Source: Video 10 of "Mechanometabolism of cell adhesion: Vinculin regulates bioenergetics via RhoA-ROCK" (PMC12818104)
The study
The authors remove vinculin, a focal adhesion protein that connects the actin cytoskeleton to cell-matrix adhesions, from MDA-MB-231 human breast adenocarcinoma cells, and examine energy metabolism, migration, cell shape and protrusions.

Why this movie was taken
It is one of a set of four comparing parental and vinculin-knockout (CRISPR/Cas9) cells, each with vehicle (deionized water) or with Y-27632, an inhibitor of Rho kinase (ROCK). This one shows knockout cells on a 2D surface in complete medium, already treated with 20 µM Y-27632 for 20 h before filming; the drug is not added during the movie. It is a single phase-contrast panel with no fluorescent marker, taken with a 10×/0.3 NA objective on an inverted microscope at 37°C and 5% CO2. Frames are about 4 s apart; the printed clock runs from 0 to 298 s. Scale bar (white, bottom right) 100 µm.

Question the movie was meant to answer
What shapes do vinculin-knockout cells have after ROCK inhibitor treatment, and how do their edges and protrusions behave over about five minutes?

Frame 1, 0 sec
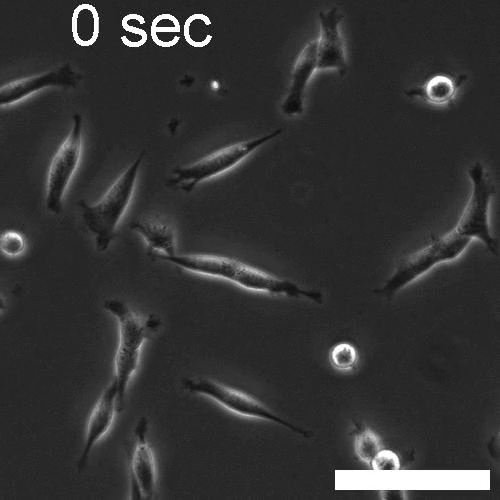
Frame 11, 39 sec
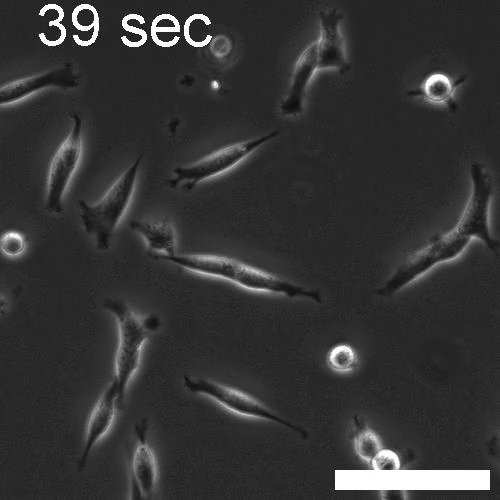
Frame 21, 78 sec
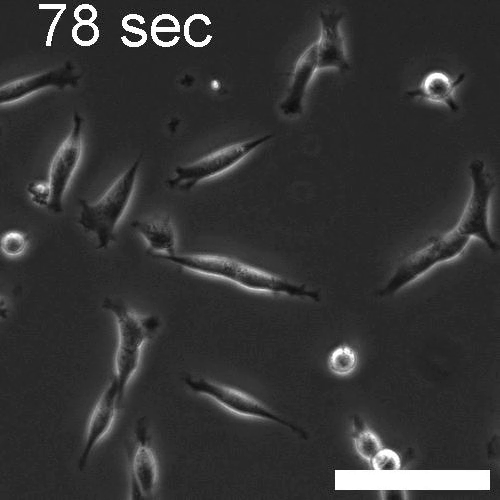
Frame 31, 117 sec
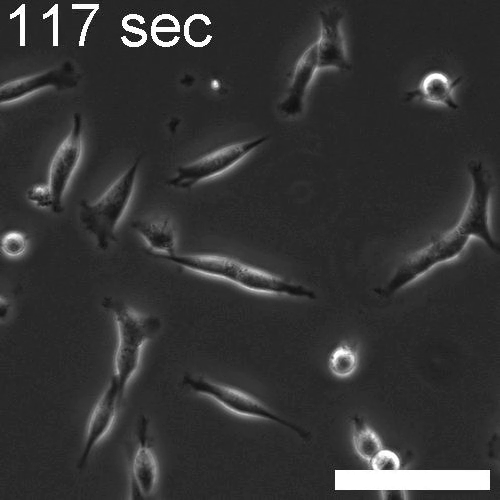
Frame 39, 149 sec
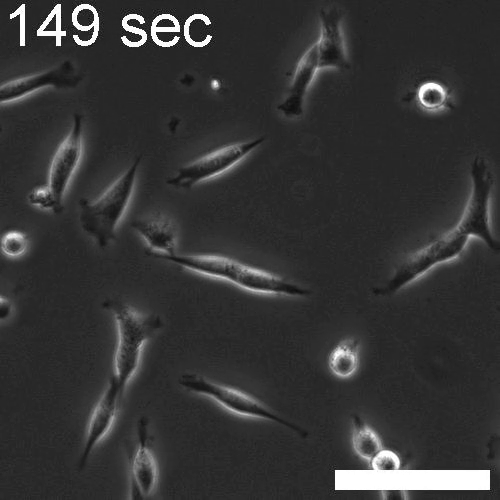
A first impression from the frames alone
Two kinds of tail withdrawal occur in the same drug-treated field: a steady slow draw-in and a sudden decaying recoil. The central spindle's tail shortens about 17 µm with no obvious jump, at several micrometers per minute for the first two minutes, then slows. The long spindle's left end instead loses roughly 6 µm in 8 s and then decelerates. The second fits stored elastic tension released when an anchor fails. The first is too sustained for a single recoil, and fits a tail whose adhesions peel progressively or that is still pulled actively. ROCK-independent myosin II activity, such as through MLCK, or membrane tension could drive it. The contrast suggests that adhesion failure mode, and not only contractility, sets tail behavior without vinculin.

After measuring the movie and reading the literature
One slow and one snapping cell-tail withdrawal
In one field of vinculin-free cancer cells treated with a ROCK inhibitor, one tail drew in over minutes and a thin thread on another cell let go suddenly, but these are one event each, a third retraction fell in between, and one untreated parental cell also lost its tail abruptly, so no effect of vinculin loss is shown.

What could not be tested comes first: there is one phase-contrast field per condition, no adhesion marker and no myosin inhibitor movie. Neither the mechanism nor a role for vinculin can be decided here.

A crawling cell must free its rear. The first reader saw two knockout cells under ROCK inhibition do so differently, and both events are real. The central cell's thick tail shortens 16-20 µm, at about 7-8 µm/min between 20 and 120 s, then about 3 µm/min, and stops near 240 s. It is not steady: a delayed exponential with a time constant near 130 s fits best of the models tried. No clear snap appears, though one step of about 1.5 µm near 86-90 s cannot be excluded. The long spindle's left end is a thin thread that holds until 188 s, loses 5-6 µm in one 4 s interval, then retracts ever more slowly. Whether that decay is exponential depends on the threshold.

Two kinds is more than the counts allow. Of 5 measured ends on 4 cells, 1 was slow, 1 sudden, 1 intermediate (about 20 µm/min at peak) and 2 stable. The intermediate one is the other end of the same spindle. Nor are the two like for like: the thread lies along a neighbour and may have been anchored to it. I favour ordinary rear retraction in different geometries (0.65). Residual active pulling in the slow tail is equally untested, since slow relaxation and sustained pulling predict similar curves.

The other movies do not show a vinculin effect. One parental vehicle tail lets go near 247-255 s at about 50 µm/min as the cell rounds. It had already lost side branches, and tracking failed before any decay could be measured, so it shows abrupt release only. In the parental field with drug, 0 of 3 tracked tails moved more than about 1.5 µm. This is compatible with weaker anchoring in the knockout (3 of 5 ends), but the ends were chosen by eye. Vehicle-treated knockout cells have no tails to compare.

The passages read in the source paper concern blebs, spreading and energy; Figs 3, 4 and S3 do not plot tail kinetics. The nearest paper opened reports longer trailing ends in monocytes with Y-27632. What remains new is three speed traces. The decisive test is many kymographs from both genotypes with drug, with paxillin marked and with blebbistatin.

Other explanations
(a) Two adhesion failure modes set by vinculin loss: for, 1 slow and 1 sudden event in the knockout field; against, 1 intermediate event, 1 abrupt parental event, no like-for-like comparison. About 0.07.
(b) Active pulling by residual myosin (MLCK, incomplete block) contributes to the slow tail: for, shortening for about 240 s, speeding up near 25-30 s, and the body granule beside the tail also moves away from the tip in the kymograph; against, a slow passive relaxation fits the same curve, and the authors report that ROCK and myosin inhibition suppress blebbing in these cells. Untested; may coexist with the best reading. About 0.3.
(c) The snapping thread was anchored to the neighbour, not the substrate: it lies along the neighbour's lower edge and reaches its dark process. Cannot be decided without a marker; compatible with recoil but removes the comparison with a substrate-anchored tail. About 0.35.
(d) Drift or focus artefact: total drift 1.2 µm, and 2 of 2 stable ends tracked in the field moved under 2 µm. Below 0.03.
These overlap, so they do not sum to one.

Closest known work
Nearest paper opened: PMC4848558 (passages only). Same: Rho pathway in 2D tail retraction, and Y-27632 elongating trailing ends. Differs: human monocytes, vinculin not manipulated, no slow-versus-snap kinetics in the passages read. Left as new: only the speed traces of three retractions in vinculin-knockout, drug-treated cells.
Abstract openings only, not opened: PMC10881163, irregular abrupt retractions of a narrow trailing edge in fibroblasts; PMC3523968, viscoelastic model with tail detachment; PMC3580286, vinculin and force-dependent release of adhesion proteins.
From memory, not found by search: Chen 1981, fast passive then slower active trailing-edge retraction in fibroblasts. This would be the closest precedent; a lead, not tested.

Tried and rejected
Series of snaps in the slow tail: step series at 30-115 s has SD 0.68 µm and lag-1 autocorrelation -0.52, as tracking noise would give, but one step of about 1.5 µm is not excluded. Constant-rate slow tail: rejected by AIC. Automatic cleared-length measure of the snap: contaminated, preferred a line. Early crops missed the central tail tip, replaced. Body tracking by correlation (1.5 µm) disagreed with the granule in the kymograph (roughly 5 µm), so tail shortening relative to the body is not quoted. Parental vehicle 'centre tail' trace (net 3.8 µm) has a 7.2 µm first-frame jump and is not used; the parental released tail could not be tracked after frame 67. Several kymograph lines in a check, including a parental 'right tail', missed or only partly covered their tails and are not counted.

